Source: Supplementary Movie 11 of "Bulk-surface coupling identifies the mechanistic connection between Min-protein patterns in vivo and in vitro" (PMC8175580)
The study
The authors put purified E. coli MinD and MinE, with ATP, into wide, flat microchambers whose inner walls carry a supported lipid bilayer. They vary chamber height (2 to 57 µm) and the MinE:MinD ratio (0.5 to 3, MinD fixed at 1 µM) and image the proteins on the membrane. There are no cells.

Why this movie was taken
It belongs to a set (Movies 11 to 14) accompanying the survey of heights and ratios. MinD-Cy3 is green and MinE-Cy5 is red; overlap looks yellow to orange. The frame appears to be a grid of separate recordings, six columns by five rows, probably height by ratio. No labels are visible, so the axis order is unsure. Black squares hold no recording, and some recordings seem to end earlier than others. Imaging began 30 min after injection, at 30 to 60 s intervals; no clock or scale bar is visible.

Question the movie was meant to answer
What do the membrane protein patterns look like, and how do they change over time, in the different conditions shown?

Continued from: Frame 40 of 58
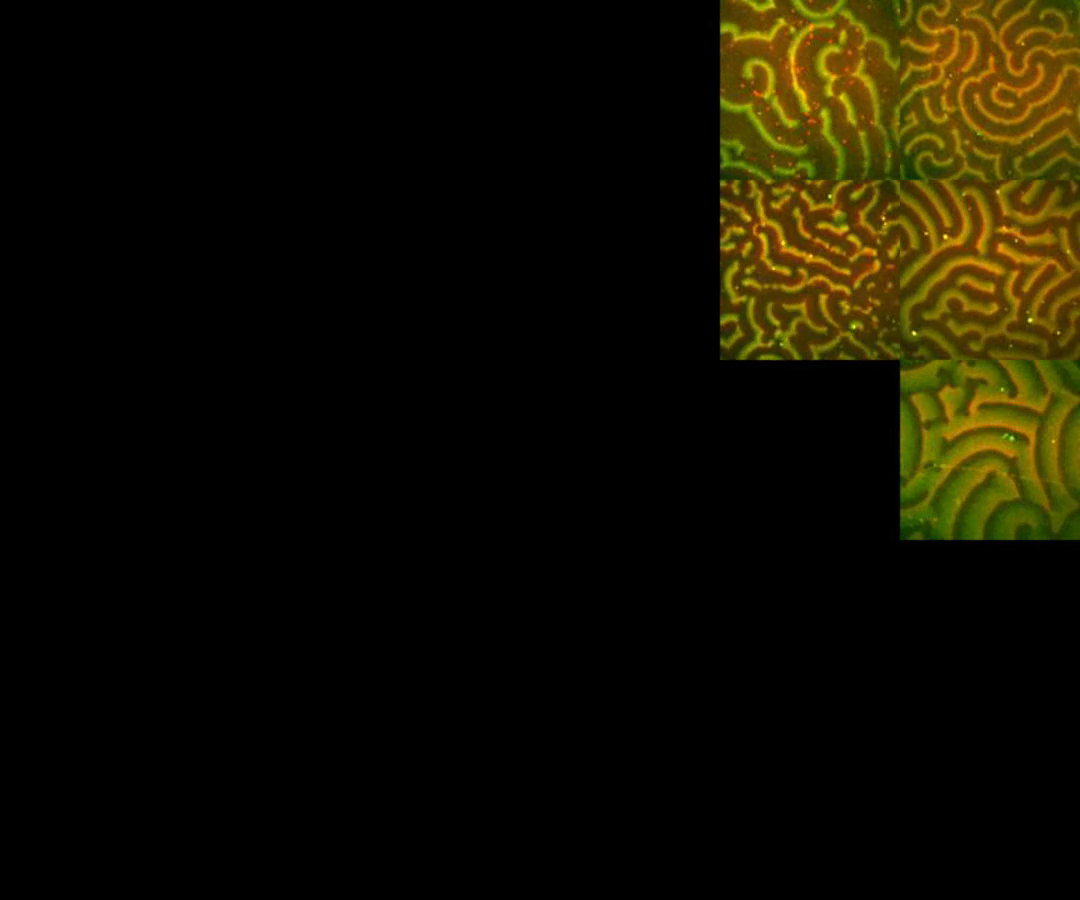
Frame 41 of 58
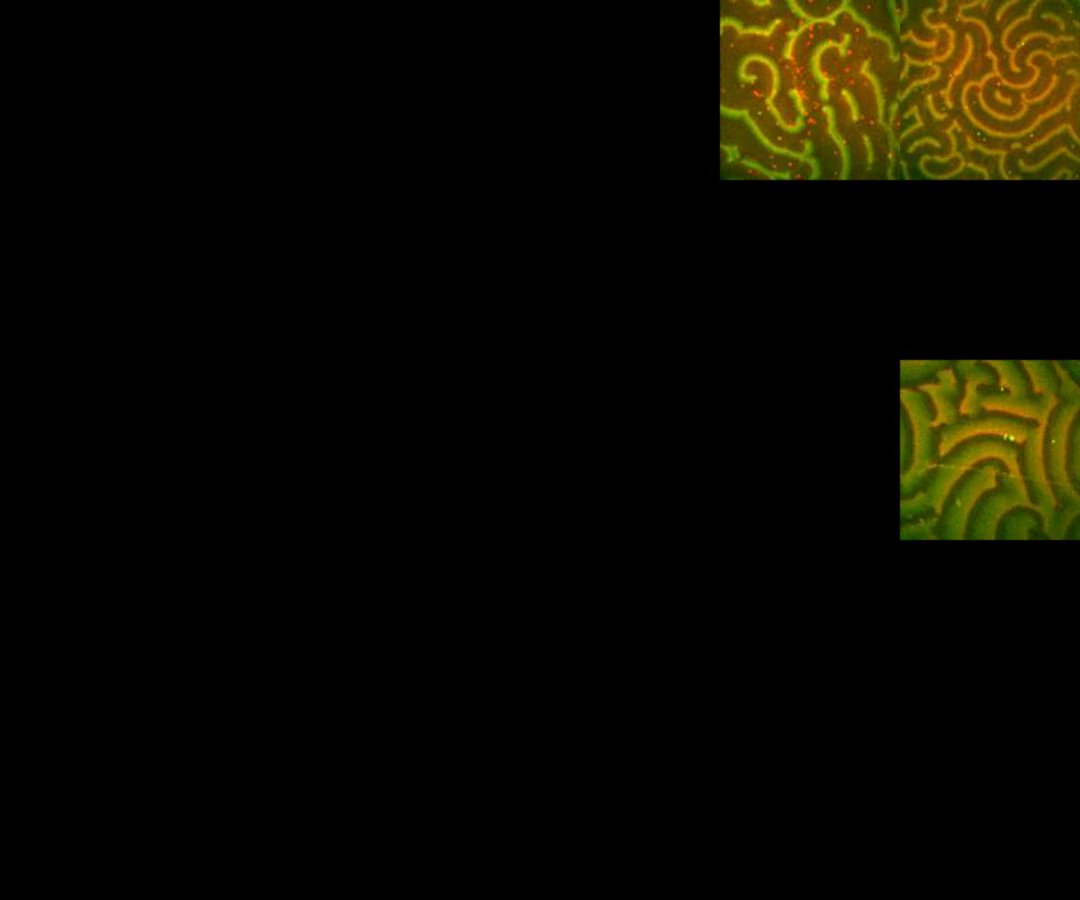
The Min cycle was still running in the fragmented maze and the striped chamber when both vanished in one step. Each had strong, MinE-rimmed bands one frame earlier, so their recordings probably ended. Whether the restless patch would ever have settled into a lasting wave stays unknown.

In the looser-spiral chamber, the left-hand hook widens and stays linked to its tail as one long band. The long band beside it, MinE-rich along its middle a frame ago, has lost that middle, leaving its upper arc and a short lower piece that joins the tail. MinE had probably driven MinD off the middle while the hook's front recruited MinD nearby, though annihilation on meeting could look the same at this sampling.

The neighbouring spiral keeps its centre. Its inner tip is now a short, separate segment enclosed by an arc, almost exactly as four frames earlier, so the detached segment is a recurring phase of the core's cycle rather than a new break. A curl near its margin closes into a loop. The broad domains shift but keep their MinE-rich rims.

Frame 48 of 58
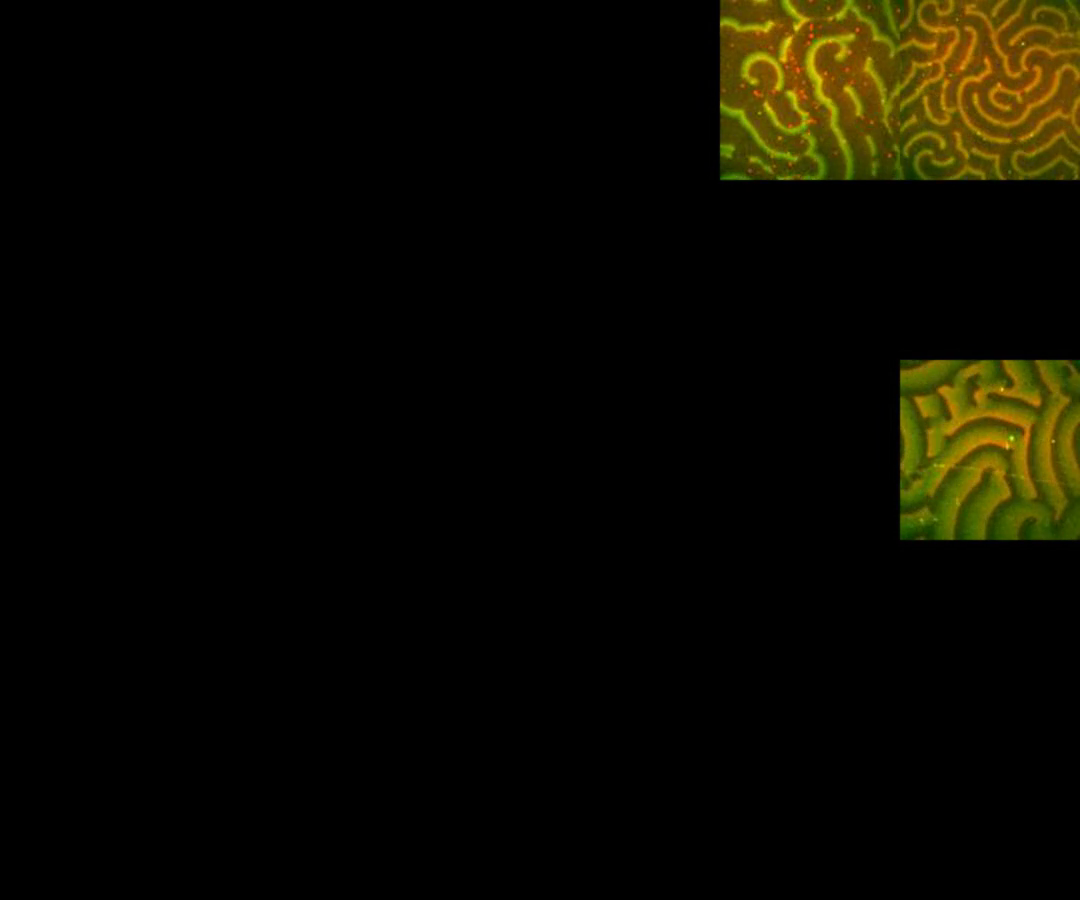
In the looser-spiral chamber the Min cycle completes about one apparent turn. The left-hand hook opens outward along its MinD-rich edge and closes against a neighbouring band, then a new hook appears inside and widens again, as expected if MinD rebinds membrane that MinE has just cleared. On the opposite side, bands again join into a loop and separate, and the gap in the long central band closes at the same phase as before. After five frames the hook and central band both fall well short of their earlier stage; the layout returns after about six. The tips and sequence are unchanged, so the rotation is orderly but its apparent period has kept lengthening, from under four frames at the start.

The neighbouring spiral's inner segment detaches, curls and rejoins on a cycle of about four frames, so its tight curl now is mostly another phase of the same turn. Its arms, MinD-rich on the outside, step inward between frames, which again suggests waves really running outward and completing most of a turn per frame. The broad domains keep their nested arcs and MinE-rich rims, but some pieces remain short and blocky along one side, so wave order there is still incomplete.

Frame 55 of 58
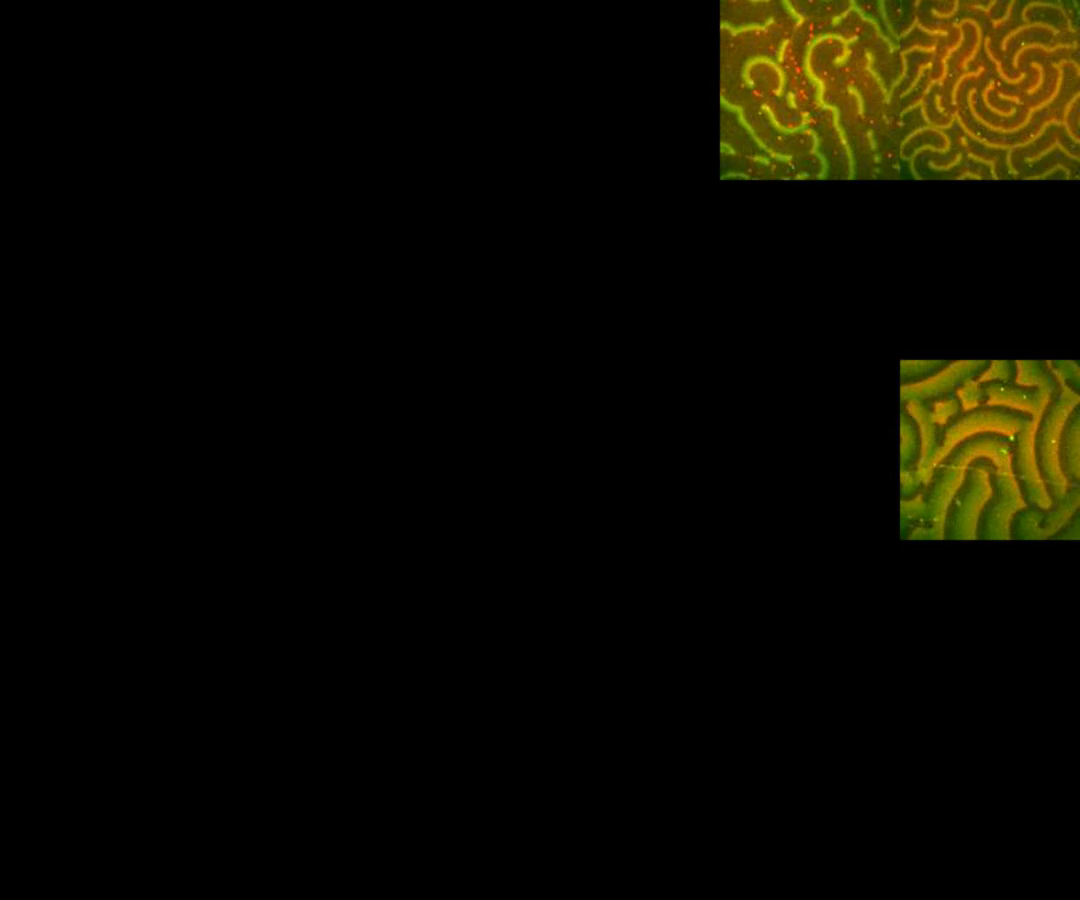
The Min cycle in the looser-spiral chamber completes another apparent turn, and more slowly than the last. The left-hand hook expands along its MinD-rich outer edge, opens into an arc, then gives way to a smaller hook. That hook is far behind its starting stage after five frames, and the chamber's layout returns only after six to seven, though hidden turns remain possible. Beside it, a short stub lengthens into a U-shaped band while the previous U opens and moves away, as expected if successive waves use membrane that MinE has cleared. The bands are also slightly narrower than at the start, while the average MinD-Cy3 signal has not fallen, so bleaching of MinD is an unlikely reason.

The neighbouring spiral keeps its centre and its four-frame cycle. Compared at the same phase, its inner coil opens a little more each time until it has become nested open arcs, so a slow change in the tip is real and sits on top of the faster turning.

A broad domain repeatedly curls at its free end and reopens, supporting a turning tip there. Along one side, blocky domains pinch off and rejoin while keeping MinE-rich rims, so local defects persist within otherwise ordered arcs.

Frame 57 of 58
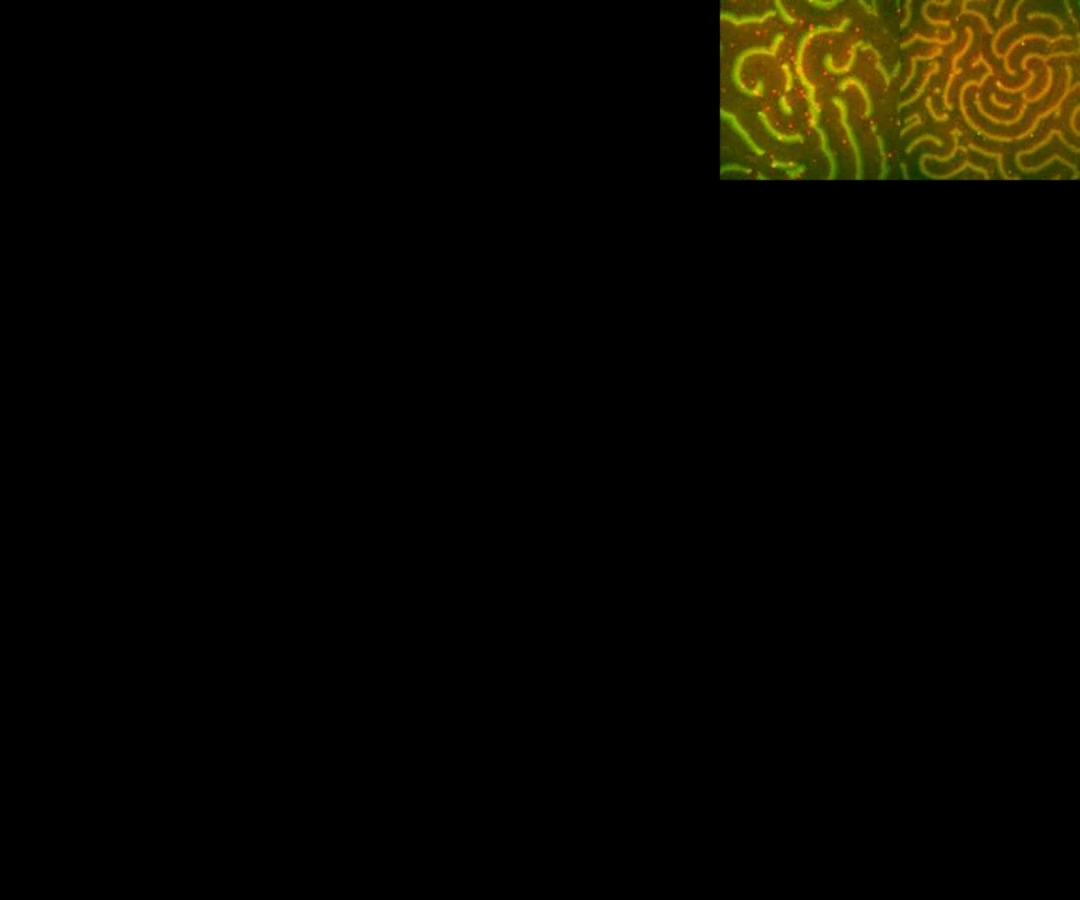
The broad-domain chamber was still cycling when its recording disappeared in one step. In its last frame its domains had strong MinE-rich rims and clear depleted channels, so the recording probably ended. Its nested arcs therefore lasted as long as they were observed, but whether the blocky defects along one side would ever have been absorbed is unknown.

In the looser-spiral chamber, the left-hand hook widens over one frame, then opens into a larger C with its inner end still curled, as expected if MinD keeps binding along the outer edge while the tip turns. The larger hook beside it gives way to a long outer arc with a separate small hook inside, and a short stub nearby becomes a curved band. New fronts are thus still forming on membrane that MinE has probably cleared, so the cycle has not stopped. It may be slowing, because the layout now best matches that of seven frames earlier.

The neighbouring spiral keeps its centre, where a short inner segment again lies within nested arcs. This is the same phase that recurs about every four frames, so it supports a core that keeps turning as well as slowly changing shape.

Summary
MinD-ATP binds the membrane and recruits more MinD and MinE; MinE then triggers hydrolysis and release, and MinD must exchange its nucleotide before rebinding. Patterns were already present in all nine recordings at frame 1, 30 min after injection. If each frame is one 30 to 60 s interval, the movie adds roughly 30 to 60 min.

The large spiral kept its core until its recording ended (frames 1 to 20). Two other recordings held spirals to frame 57. In the looser one the hooks repeated in the same places, but the apparent period rose steadily from under four frames to between six and seven. Stripes and the surroundings of the large spiral became longer, nested arcs by about frame 20, and broad domains kept ordering until about frame 45, probably as waves merged, annihilated and fell into step. The fragmented maze gained longer bands at first but was more broken again by frames 31 to 40, and kept a restless side. Three adjacent recordings dimmed early, and the faint rings became undetectable by frame 20. Most recordings vanished abruptly with patterns intact, so they probably ended rather than the reaction stopping.

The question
The proteins form one large regular spiral, looser or more crowded spirals, a fragmented maze, stripes, broad domains with depleted channels, dim arcs and irregular patches, and faint rings. Frame 1 shows this diversity; order grows mainly over frames 1 to 20, with repeated cycling throughout. In the looser spirals, hooks grow toward their MinD-rich edge, as expected for waves led by MinD. In five others (large spiral, crowded spirals, maze, stripes, broad domains) bands seem to step toward their MinE-rich side. MinE is known to pile up at the trailing edge (PMC3854456), so this is probably an illusion of sparse sampling, with a true cycle shorter than two frames. The movie answers the question partly: appearance and lasting change are clear, but unlabelled conditions prevent assigning patterns to height or ratio, sampling hides true speeds and even directions, and unequal recording lengths hide later fates.

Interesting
First, the looser spirals slow while their bands cover less membrane (38% falling to 33%) and MinD-Cy3 does not fade (frames 1 to 57). Falling ATP, loss of active protein or a change in the bilayer could each do this; Min waves have also slowed over time in an unflowed control (PMC9883515). I am confident of the trend but not its size: one hidden turn per frame would shrink the slowing to about a tenth. Imaging every few seconds, with and without ATP regeneration, would test it.

Second, one spot in the fragmented maze gathers both proteins into a compact domain about every four frames, always at the same place, without sending out a lasting wave (frames 7 to 38), while the field around it filled and emptied on alternate frames early on. A local membrane defect, or floor and ceiling membranes exchanging protein, could cause this. The timing is clear; either cause is a guess. Imaging both membranes together, with FRAP of the bilayer, would test it.

Third, the crowded spiral's core detaches and rejoins its tip on a four-frame cycle, and at equal phase its coil slowly opens (frames 41 to 57). The core may meander, or waves from neighbours may press on it. I am fairly sure of the shape change, less of the cause. Tracking the tip at high frame rate would separate these.

